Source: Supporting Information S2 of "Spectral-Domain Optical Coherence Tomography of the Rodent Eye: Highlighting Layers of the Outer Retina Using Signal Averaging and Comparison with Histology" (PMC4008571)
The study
The authors image the retina of living, isoflurane-anaesthetised mice and rats with SD-OCT, a non-invasive method that builds cross-sections from light reflected back by the tissue. They develop a way of combining many scans into one image and compare it with histological sections.

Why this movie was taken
It illustrates the image-processing step. It is the version after processing with ImageJ; Supporting Information S1 is the version before. Processing used the StackReg plugin to deal with breathing movements; frames are then combined into a single image. Device: Bioptigen 840 nm HHP. No dye or label: grey level shows reflectance, brighter meaning more light returned. Single panel, 16 frames, each a cross-sectional scan; a related figure describes 16 images spaced 1 µm apart, so successive frames may be neighbouring positions rather than a time course. No clock, scale bar or layer labels. Species and strain are not stated for this file; probably a C57BL/6JRj (pigmented) mouse, as in that figure.

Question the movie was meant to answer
After processing, how do the position and appearance of the retinal layers compare from one scan to the next?

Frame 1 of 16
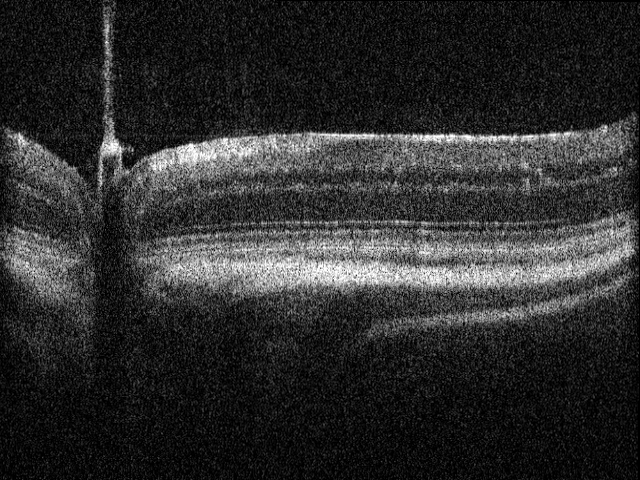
The retina of a living, anaesthetised rodent, probably a pigmented mouse, is seen here in cross-section at the optic nerve head, with contrast coming only from reflected light. Light crosses the retina from the vitreous to reach the photoreceptors. Their signals return through bipolar cells to ganglion cells, whose axons run along the inner surface and leave at the disc. The brightest inner tissue lies beside the disc, where those axons converge, and the other layers break off there because the nerve passes through.

Away from the disc the layers are continuous and orderly. The reflective inner plexiform neuropil lies above the darker inner nuclear layer, then come the thin outer plexiform line and the dark outer nuclear layer of photoreceptor cell bodies. Below are a fine line, probably the external limiting membrane, the photoreceptor segment bands, and strongly scattering pigment epithelium and choroid. The deeper curved band may be sclera.

A strand rises from the disc into the vitreous, probably a remnant of the hyaloid artery that feeds the developing eye. It and the disc vessels likely cast the dark shadow beneath.

The series tests whether, once breathing motion is corrected, these layers stay aligned between scans, which may be neighbouring positions.

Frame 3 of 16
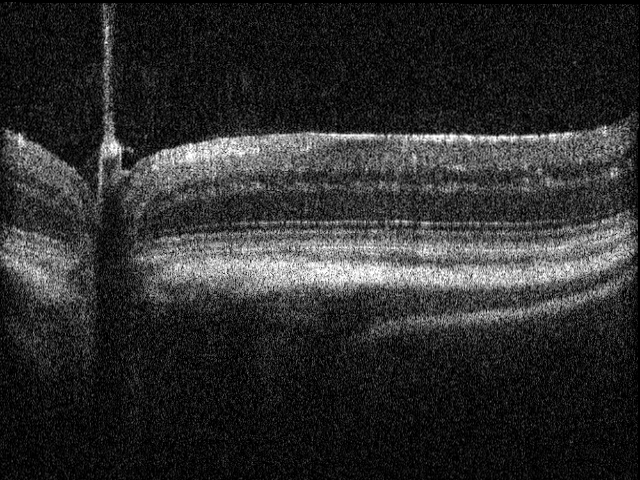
The retina did not visibly change over these three scans. The inner surface, the plexiform and nuclear layers, the photoreceptor bands and the pigment epithelium-choroid keep their depth and thickness, as expected if the scans sample almost the same tissue. Breathing moves the whole eye rather than one layer against another, so simple realignment can restore the match.

The finest reflections do vary. Small bright spots along the inner nuclear layer's borders differ between scans. Rodent retinas carry capillary beds at these depths, so some are probably capillaries, varying with blood flow or a slightly different section, though speckle alone could do this.

At the disc, the strand's base keeps two reflective walls around a darker core, which fits a vessel remnant or its glial sheath. A small tissue bridge to the neighbouring rim looks clearer now, but was already faintly present, so it is not growth.

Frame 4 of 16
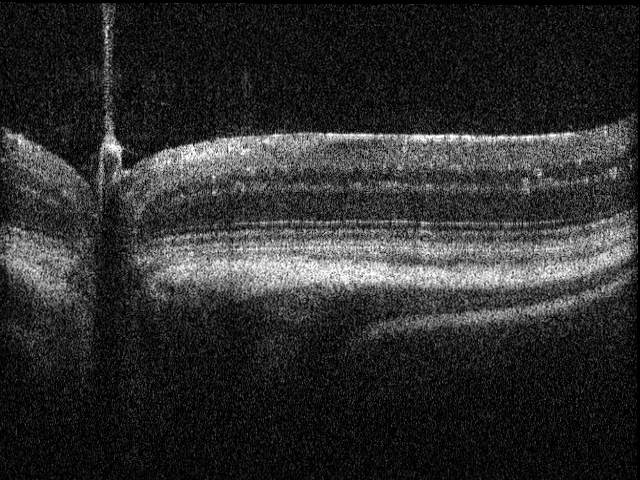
The retina again shows no real change: the inner surface, plexiform and nuclear layers, limiting-membrane line, photoreceptor bands and pigment epithelium-choroid stay in register beside the disc and far from it. No layer has swollen or shifted against its neighbours, so the tissue behaves as one sheet after realignment.

The section through it has probably slipped a little. The tissue's fine grain matches the last scan less well than the first three scans matched each other (correlation about 0.17 against 0.26), and the short spur from the strand's side has faded to a faint thread. Both fit a neighbouring cut through a delicate remnant better than tissue loss.

The small bright spots bordering the inner nuclear layer divide into two kinds. Those far from the disc recur at about the same places despite the changed grain, which leans toward real structures, probably capillaries of the intermediate and deep beds, although part of the grain is still shared and speckle can recur with it. Nearer the disc, a stacked pair at the layer's two borders stands out only now; it could be capillaries entering the section, or speckle.

The strand keeps its two-walled base and its bridge to the rim.

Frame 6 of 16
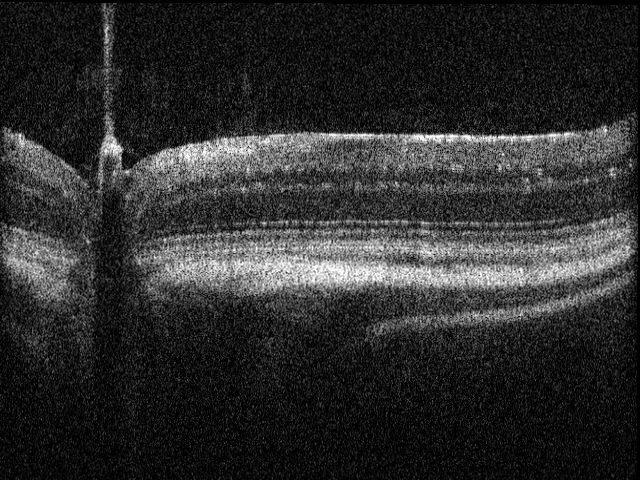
The retina again holds its structure: from the inner surface to the pigment epithelium-choroid, every layer keeps its depth and thickness, so nothing here suggests swelling, detachment or cell loss.

The stacked pair of bright spots near the disc has faded, so it was either speckle or capillaries that only briefly shone in the section. Several spots far from the disc persist along the inner nuclear layer's borders, with varying brightness. Frames 4 to 6 share much of their fine grain, so they cut nearly the same tissue, and speckle from still tissue would persist too. Their persistence here is compatible with capillaries but does not strengthen that case. If they are capillaries, moving blood cells could contribute to the flicker; scans alone cannot tell.

The external limiting membrane, if correctly identified, is the row of junctions joining Müller glia to photoreceptors. Its line stays crisp away from the disc and fades toward it, probably because tilted tissue returns less light and shadowing increases, not because the junctions are missing.

The strand, its bridge and the faint side thread remain, which argues against loss of the remnant.

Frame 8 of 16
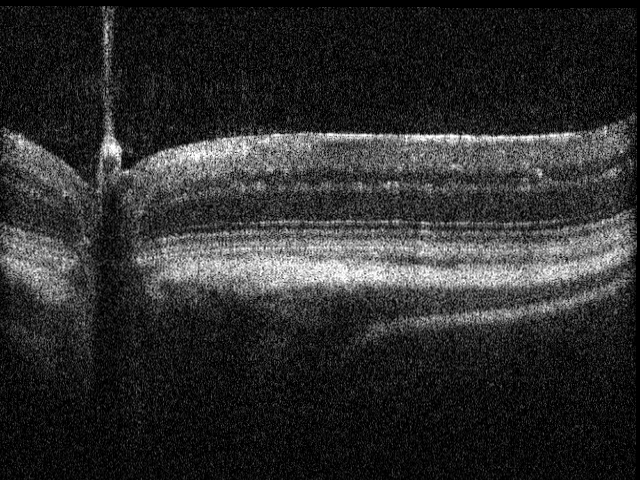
The retina keeps its layered architecture, with the plexiform, nuclear, photoreceptor and pigment epithelium-choroid layers still aligned, so nothing suggests the tissue itself has changed.

The probable external limiting membrane can be followed close to the disc, where it had faded before. This supports the earlier reading that the Müller glia-photoreceptor junctions continue there and only return a weak or variable signal.

A pair of bright spots stands out in the outer plexiform layer midway along the retina, with weaker counterparts in earlier scans, and the cluster far from the disc also persists. Such recurrence excludes random noise and fits capillaries of the deep and intermediate beds, but these scans share much of their grain, so recurring speckle is not excluded.

Below, a narrow reflective column crosses the limiting-membrane line and photoreceptor bands, about 15 to 20% brighter than the tissue beside it, and it has been there at the same place since the first scan. The plexiform and nuclear layers above it are not brighter, so extra light from above would not explain it. A small local irregularity in the photoreceptors is more likely.

The strand's base looks more filled, its two walls less distinct, probably from a slightly different cut or speckle.

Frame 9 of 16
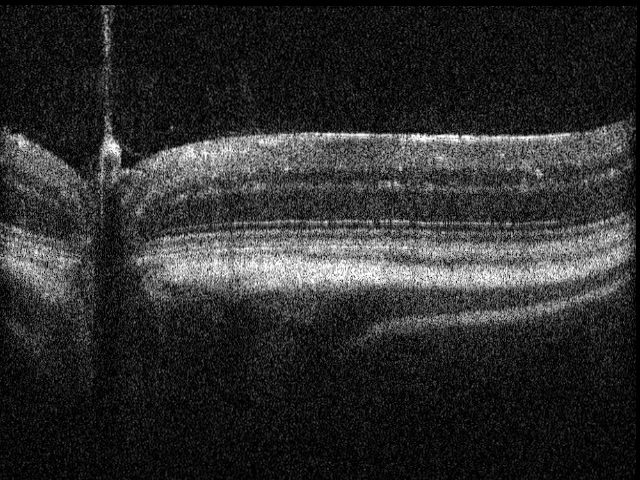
The retina's layers again keep their depth and thickness, but the section has moved within the tissue. The fine grain now matches the previous scan poorly, and the strand above the disc returns less light and looks thinner, so this cut probably grazes the remnant's side. The eye seems to be starting a larger movement, perhaps a breath.

Beside the disc, the outer plexiform layer, where photoreceptors contact bipolar and horizontal cells, can be followed as it bends down toward the nerve and ends in a brighter patch. This fits synaptic layers tapering where ganglion-cell axons turn into the nerve.

The reflective column in the photoreceptor bands is dimmer at the limiting-membrane line but still present below it. Its survival in a changed section favours a real local irregularity of the photoreceptors over speckle. The midway outer plexiform pair and the far cluster persist too, still consistent with capillaries.

The strand's base again shows a darker core between two walls, so its filled look was not a lasting change. A speck in the vitreous near the disc, faint in the last scan, is now well above the noise; a hyalocyte, a resident vitreous macrophage, is one possibility.

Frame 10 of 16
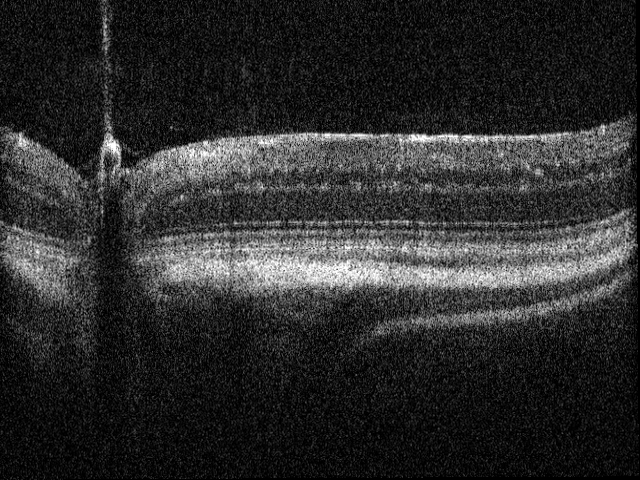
The retina keeps its layer order and thickness while the eye moves. In the unprocessed version the whole retina drops between the last scan and this one by about 7 pixels, more than over all earlier scans together near the disc. At the edge farthest from the disc, the layers curve up about a pixel more than before, all together. A shared bend excludes swelling or detachment; since registration removes simple tilt, it probably records motion while the scan swept across.

The outer plexiform layer carries a row of bright beads, much as in the previous scans. In other rodent retinas the deep capillary bed lies here, though speckle may add some. In the far cluster, the compact spot at the inner nuclear layer's inner border stays bright although the grain around it now differs from the early scans, which favours a real vessel. A thin oblique thread joins it, possibly a linking vessel. The spot nearest the far edge has dimmed, as if the section has left it.

The vitreous speck recurs and, before realignment, moved down with the retina, so it is a real object in the eye; a hyalocyte remains a guess. The strand's base shows its dark core between two walls especially clearly, with brighter tissue below, so the core is not merely shadow.

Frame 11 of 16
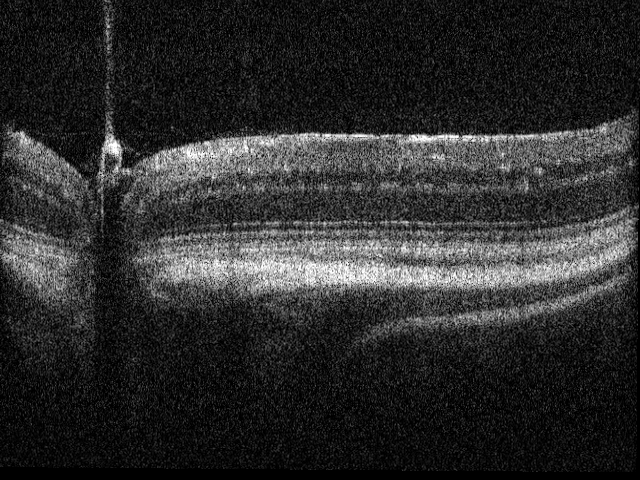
The retina's tissue again does not visibly change, but its layers are bowed: both ends sit 2 to 3 pixels higher than the middle. A tilt would raise one end and lower the other, and curvature of the eye would be the same in every scan. The bow is better explained by the eye moving along the light beam while the scan swept across; in the unprocessed version the retina lies lowest here, probably at the height of a breath.

The fine grain matches the last scan, so the section has held its new position. In the far cluster, the compact spot at the inner nuclear layer's inner border stays in place, strengthening the case for a vessel in the intermediate bed. The oblique thread that seemed to join it has gone, so a linking vessel is less likely. Beside it, the outer plexiform patch shows as a short upright streak reaching into the inner nuclear layer, as in several earlier scans, so it could be a vessel running toward the deep bed.

The strand remains faint, consistent with a cut through its side. Its base keeps a dark core, closed above by the bright cap and below by reflective tissue. The vitreous speck is dimming.

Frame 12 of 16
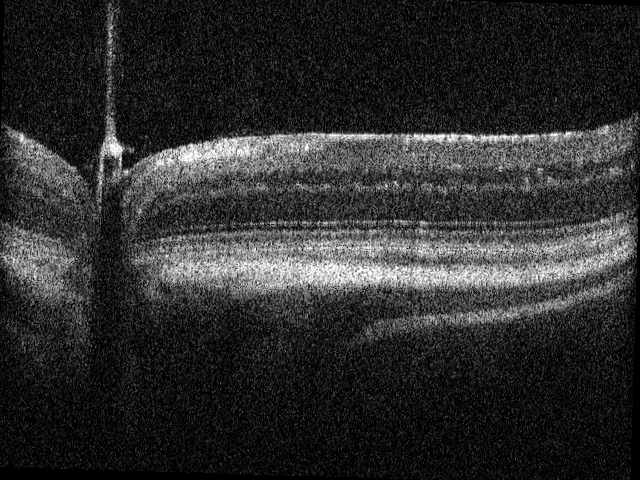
The retina keeps its layer order and thickness while the eye travels back. Before realignment its layers slope by about 1.8 degrees in this scan, yet the strand is turned by only a fraction of a degree. A true roll of the eye would turn both, so the eye more likely moved along the light beam while the scan swept from the disc outward. The registration treats this as rotation, levelling the layers and tipping the strand instead.

The section has returned close to the tissue cut at the start: the fine grain matches frames 1 to 3 better than the last scan, the strand is brighter, and its side spur is back, so its earlier fading was not loss of the remnant. The vitreous speck no longer stands out, as expected if a small real object has left the section.

The retina's ending at the disc is clearer here. The outer plexiform layer sweeps down beside the nerve, and the dark outer nuclear layer narrows to a wedge between it and the photoreceptor bands, since photoreceptors do not extend into the nerve. The strand's base again has two walls around a dark core. In the far cluster, the compact spot persists, still consistent with a capillary, while the outer plexiform part of the upright streak is weaker.

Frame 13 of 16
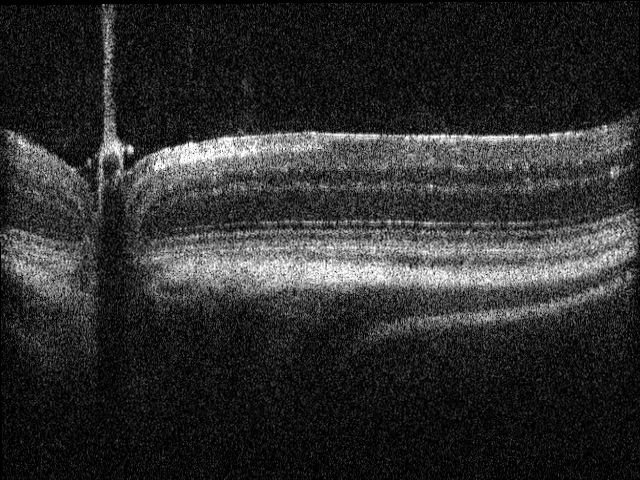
The retina keeps its layers at nearly the same depth and thickness, and the slope of the previous scan has gone from the unprocessed view, but the section has jumped to tissue not cut before: the fine grain matches no earlier scan.

The strand's base shows this most. The side spur now ends in a bright knob, about twice as bright as the spur was, and a smaller spot lies on the opposite side. These could be cut side branches of the remnant or attached cells; vitreous macrophages take part in hyaloid vessel regression (PMC11377362). Their appearance together with a new section argues against growth. The reflective cap over the core was already present; the core beneath it is now darker and reaches deeper, which fits a hollow or sheathed remnant cut nearer its middle, although shadow from the cap could add to it.

Beside the disc, the inner band of ganglion-cell axons is brighter. It was also bright in earlier scans with quite different slopes, so this cut probably crosses more of an axon bundle, rather than tilt being the cause.

In the far cluster the compact spot has vanished with the change of section, as a narrow vessel would when the cut leaves it. The spot nearer the far edge, dim two and three scans ago, is bright again and may be a capillary too.

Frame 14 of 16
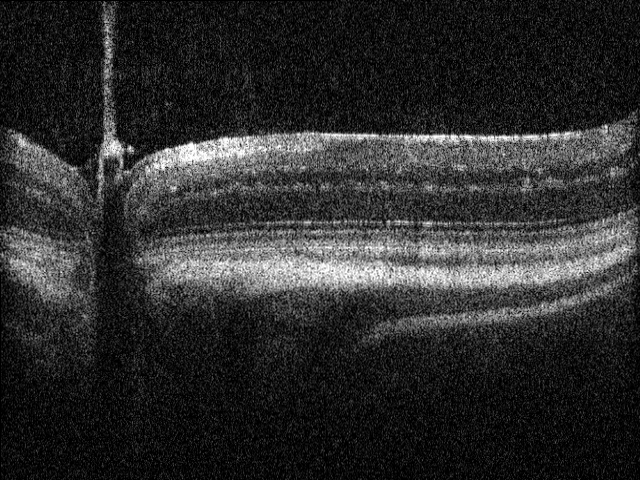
The retina again keeps every layer at the same depth and thickness, so the tissue itself has not visibly changed. Its fine grain resembles the first scans more than the last scan did, so the section is moving back.

At the strand's base, the reflective arch and its two walls around a dark core persist. This makes the hollow or sheathed vessel remnant more convincing than chance speckle. The side knob also persists, though dimmer, as expected when the section moves off its centre, so it is probably a real side branch or attached cell; the smaller spot opposite has faded and is doubtful. The bridge to the neighbouring rim is distinct again, and the retina's edge along the nerve is sharper, perhaps where axons or glia turn down into the disc.

Beads again mark both borders of the inner nuclear layer. A bright spot near the disc lies at the layer's inner border and sits where one shone in the second scan, so it is recurring, perhaps a capillary of the intermediate bed, although speckle can recur when the same tissue is cut again. In the far cluster the compact spot is back, which supports a capillary that the section left and re-entered.

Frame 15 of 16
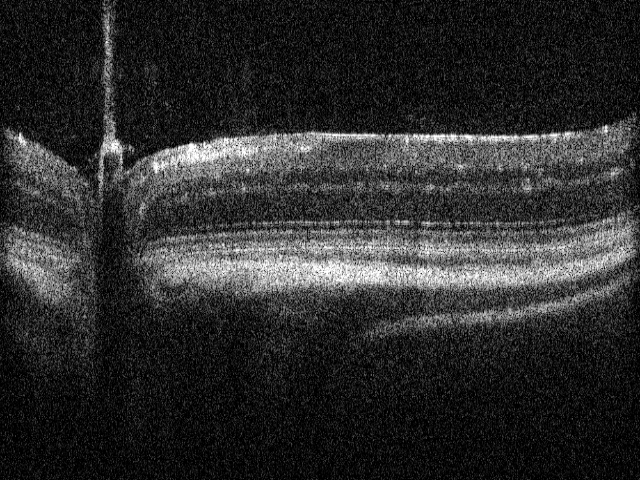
The retina keeps its layer order and thickness, so the tissue itself has not visibly changed, and its fine grain again matches the first scans, so the section is back in nearly the same tissue. Its ending at the disc is well outlined: the outer plexiform layer curves down beside the nerve to a bright patch, and the outer nuclear layer and photoreceptor bands taper to a clearer edge. The same arrangement appeared in earlier scans, so it is probably real anatomy.

Beneath the bright pigment epithelium-choroid band near the disc, a small dark pocket has a faint reflective rim. The same pocket is present at the same place in earlier scans, so chance speckle is unlikely. It could be an outer choroidal vessel, or shadow beneath the dense choroid.

The strand keeps its arch and two walls around a dark core, while its side knob and bridge are fainter. The near-disc spot at the inner border of the inner nuclear layer has faded again. In the far cluster the outer plexiform spot is compact and bright while the one at the inner nuclear layer's inner border is dimmer, so the two vary independently, as separate capillaries, or speckle, would.

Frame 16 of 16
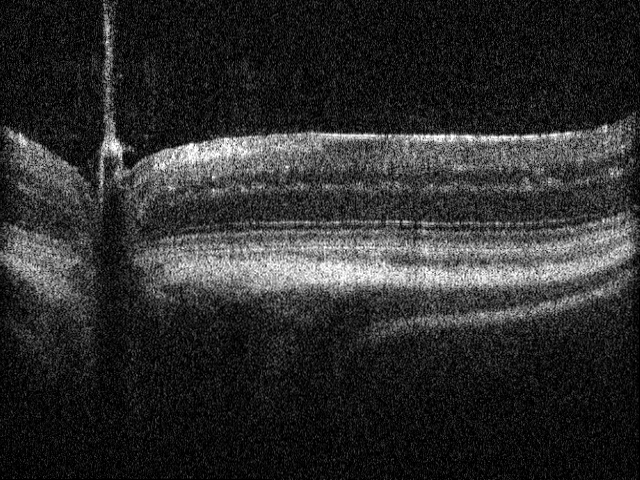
The retina ends the series with the same layer order and thickness, and no layer has shifted against its neighbours. Its fine grain matches the first three scans as well as it matches the last one, so the eye has moved away and come back to nearly the same section. That is what lets scans be combined: shared layers reinforce one another, but speckle averages out only where the scans cut slightly different tissue.

The fine reflections vary to the end. A stacked pair of bright spots marks the two borders of the inner nuclear layer near the disc, within a couple of pixels of the pair seen in frame 4, so it is the same site. As the grain differs between those two scans, capillaries of the intermediate and deep beds gain some support, though speckle remains possible. The far cluster's outer plexiform spot has weakened, while its partner at the inner border remains.

The small dark pocket beneath the pigment epithelium-choroid is still there with its faint rim. The outer plexiform curve beside the nerve is fainter, probably from a different section or speckle. The strand's base keeps its cap, two walls and dark core, and its side projection looks as it did at the start, so the remnant itself has not changed.

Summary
The living rodent retina carries signals from photoreceptors through bipolar to ganglion cells, whose axons leave at the optic disc. The reflective plexiform layers alternate with darker nuclear layers above the photoreceptor bands and pigment epithelium-choroid. All are interrupted at the disc, where the nerve passes through.

There is no clock, so timing is by frame. From frame 1 to 16 the layers kept their order and thickness; midway along, the distance from inner surface to limiting membrane varied by less than 1 pixel. What moved was the eye. In the unprocessed version the retina drifts up by about 7 pixels to frames 8–9, drops to about 11 pixels below its resting depth in frame 11, slopes by 1.8 degrees in frame 12 and settles by frames 14–16, probably one breath.

The section moved too. The tissue's fine grain forms groups (frames 1–3, 4–8, 10–11, with 9 and 13 apart), and frames 12 and 14–16 return toward the first. The scans therefore did not simply step steadily through the tissue. The strand at the disc, probably a hyaloid remnant, dimmed in frames 9–11 and brightened again; its side spur faded in frames 4–11, returned in 12 and became a bright knob in 13.

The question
The movie answers clearly for position. Before processing, retinal depth varies over about 19 pixels; afterwards the layers superimpose within about 1 pixel across most of the retina. The exception is frame 11, bowed by 2–3 pixels at both ends, because shifting and rotating a scan cannot undo motion during its sweep. The slope in frame 12 is probably such sweep motion and not a roll of the eye, since the strand barely turned with the layers.

For appearance, each layer keeps its characteristic reflectance, but fine details change: capillary-like spots, axon band, vitreous speck and strand. Many follow the change of section, which registration cannot correct. The movie cannot fully separate speckle from blood flow, or show how much the combined image improves.

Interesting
The strand's base has a dark core, two walls and a bright cap throughout, and a side knob in frames 13–14. In frames 10 and 11 tissue below the core is brighter than the core, so it is not merely shadow. It could be a persistent hyaloid vessel or glial sheath with a side branch or attached macrophage. I am moderately confident of a remnant, but not of flow or cell identity. OCT angiography or fluorescein could test perfusion; endothelial, glial and macrophage staining could identify its cells.

Bright spots recur along both borders of the inner nuclear layer, where other rodent retinas carry the intermediate and deep capillary beds. The best case is the far spot at the inner border: it stayed bright in frames 9–11 although the surrounding grain had changed, vanished in 13 and returned in 14. Moderate confidence for it, low for single appearances. Repeated scans at one fixed position, OCT angiography and vessel-stained flat mounts would separate capillaries from speckle.

A vitreous speck near the disc, clearest in frames 9–10, moved with the retina before realignment, so it is a real object, perhaps a hyalocyte. Low confidence in the cell type; macrophage labelling could test it.

The deep curved band, visible only away from the disc, is separated from the bright choroid by a dark gap. It may be sclera, with the gap being outer choroid or orbital tissue if the band lies deeper. Low confidence. Matched histology, and scans with the focus deeper or in an albino eye, could identify it.

